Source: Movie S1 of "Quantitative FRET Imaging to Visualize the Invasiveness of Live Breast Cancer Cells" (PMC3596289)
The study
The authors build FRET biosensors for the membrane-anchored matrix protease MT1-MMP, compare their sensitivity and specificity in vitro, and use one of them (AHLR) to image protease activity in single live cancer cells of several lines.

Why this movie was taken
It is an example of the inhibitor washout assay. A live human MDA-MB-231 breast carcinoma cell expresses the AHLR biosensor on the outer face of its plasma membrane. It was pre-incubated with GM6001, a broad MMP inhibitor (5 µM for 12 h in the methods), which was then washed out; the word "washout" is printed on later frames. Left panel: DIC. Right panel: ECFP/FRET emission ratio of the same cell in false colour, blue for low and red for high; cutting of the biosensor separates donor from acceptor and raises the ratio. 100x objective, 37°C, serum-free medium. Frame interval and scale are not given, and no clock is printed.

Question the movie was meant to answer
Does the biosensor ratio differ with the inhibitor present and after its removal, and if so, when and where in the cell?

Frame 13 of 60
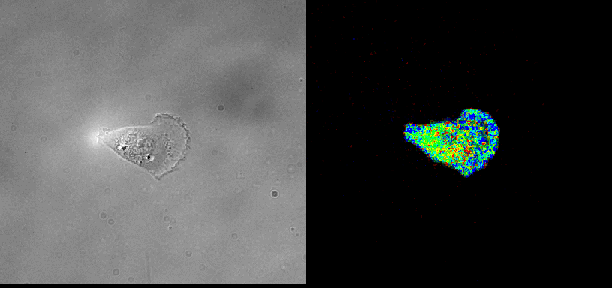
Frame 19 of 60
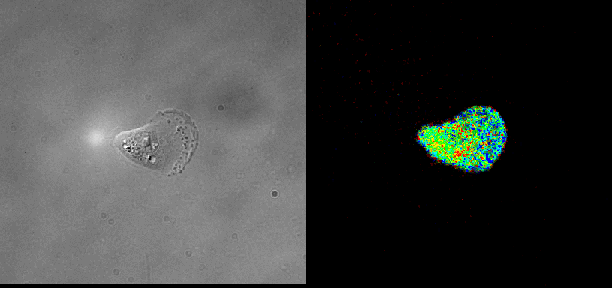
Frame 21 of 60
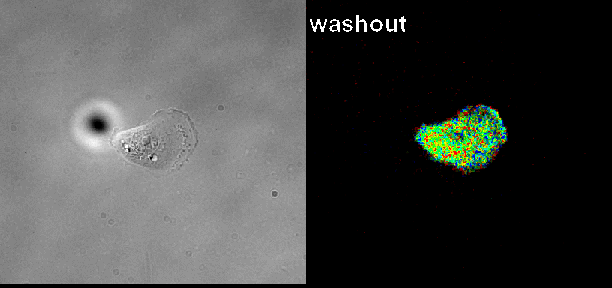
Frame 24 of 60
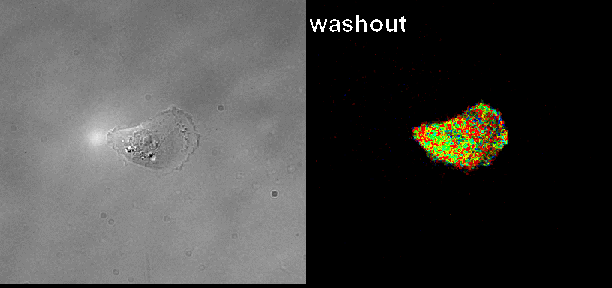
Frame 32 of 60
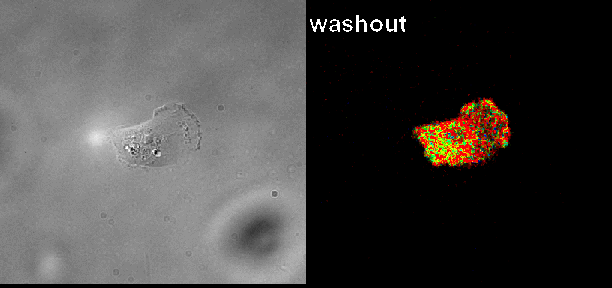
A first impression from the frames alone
The spatial ratio gradient turns over after washout. Seen: in frames 13-17 the rim and tail tip are the lowest-ratio regions and the body is higher. From about frame 32 the rear body is the least high-ratio region and the lamella and cell margin are mostly high. The pre-washout rim is fairly bright, so its low ratio is not only dim-pixel noise. Inference: thin regions may report mainly surface sensor, intact under inhibitor and cut afterwards, while the thick body adds a protected internal pool. Thickness alone cannot reverse the sign, but a background offset that changed with the medium could, because it biases thin, dim regions most.

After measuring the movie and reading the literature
Protease sensor's edge-versus-body contrast flips after inhibitor removal
In one filmed cancer cell, the thin edge showed less protease-sensor signal than the rear body while a drug blocked the proteases, and slightly more after the drug was washed out; the cause, perhaps sensor held inside the cell, is untested.

The reversal is real in the displayed ratio of this one cell, but its cause is untested and the only comparable published washout cell does not show it: in Fig. 4A the margin stays lower than the body.

With inhibitor present, front rim, rear rim, lamella and tail tip were lower than the rear body in 18 of 18 frames. After washout everything rises, the margins about twice as far. They overtake the rear body around frames 22-25, and in frames 32-60 the front rim and lamella exceed it in 29 of 29. Twelve mask choices give the same signs, with 26-29 of 29 frames positive. The late difference is small, about 0.06 of the colour scale, and compressed by red saturation. The tail tip reverses only weakly and retracts during the wash.

Bias from background is unlikely but not excluded. At matched displayed brightness the lamella and front-rim differences persist, and their dimmer pixels are less extreme. Simulated constant over-subtraction of 40-50% of the rim signal imitates the pre-wash gradient, but gives at most 0.01 of the later rise. A background that changed at the wash was not simulated; raw channels are needed.

The favoured explanation is that the rear, perinuclear body contains a less responsive, probably internal sensor pool of intermediate ratio, added to surface sensor that goes from intact to cut. Pre- and post-wash maps are anticorrelated across the cell (rho -0.67), and above the presumed nucleus the ratio is below its surroundings before and level afterwards. Evidence against a single fixed pool is equally plain. Within the body the anticorrelation is weak (-0.24); the pre-wash maximum becomes average and the post-wash minimum was not the earlier maximum. The zone ahead of the rear body is high in both states, and the rear body itself rises strongly. I therefore hold this explanation at about 50%. Real marginal protease activity may contribute, but does not explain why the body is higher under inhibitor.

Movie S2, never inhibited, shows only an edge-high gradient and cannot test reversal. Fig. 6A shows opposite gradients in two different cells, and Fig. 5B a low edge under inhibitor.

The paper quantifies only the periphery and does not discuss the reversal or an internal pool in the passages read. False ratio gradients at thin edges are known (PMC8418531). What remains new is a turn-over within one cell: a caution for reading this movie's spatial map, pending surface labelling, an uncleavable sensor and a mock wash.

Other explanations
1. Background mis-subtraction, constant or changing with medium (about 20%). In a simulation of a uniform cell, assuming Fig. 4's 0.4-1.1 scale, constant over-subtraction of 40-50% of rim signal reproduces much of the pre-wash gradient (0.46 to 0.32) but at most +0.01 after washout, against +0.06 seen; smaller offsets make little gradient (checks for small offsets). A change of offset at the wash was not simulated and stays open. Also against: regional differences survive brightness matching; lamella and front-rim dim pixels are less extreme; lamella value fell 0.92 to 0.73 over frames 1-18 while its index went 0.36 to 0.39. Brightness is clipped, so this is not decisive.
2. Real spatial protease activity, high at the margin after washout (about 20%, can coexist). For: the authors' reading and Movie S2. Against as sole cause: does not explain the higher body under inhibitor; all margins, including the rear rim, behave alike.
3. Thickness, noise, channel shift or refocus (about 10%). Fixed thickness or a lateral shift cannot give low signal at both ends and then flip; a focus change at the wash (DIC frames 18-21) was not measured in fluorescence, but would have to persist to frame 60.

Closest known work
Nearest: PMC3596289 (source, opened): same sensor, line and inhibitor; Fig. 6A shows both gradient directions in separate cells. Left as new: the turn-over within one cell and its crossing time. PMC8418531 (opened, passages): background and noise create false thin-edge ratio gradients; differs in biosensors, and no treatment-induced reversal in passages read. Not opened: ref. 29, the group's earlier NL biosensor, known only through the source as showing MT1-MMP activity at the migration front (not found in search); PMC2517613 (abstract): diffusion blurs membrane FRET maps; PMC11816416 (abstract): review of MT1-MMP delivery to the leading edge.

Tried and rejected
Same-place test of a single fixed pool inside the body: not met. Noise and small offsets and large constant offsets: neither gives both gradients at the observed size. Brightness matching and 12 mask choices: reversal survives, except for the tail tip, which is weak. Movie S2 as replicate: not testable. Fig. 4A: no reversal. Fig. S4: weak, ambiguous contrast. Searches for protected internal sensor pools: nothing relevant.

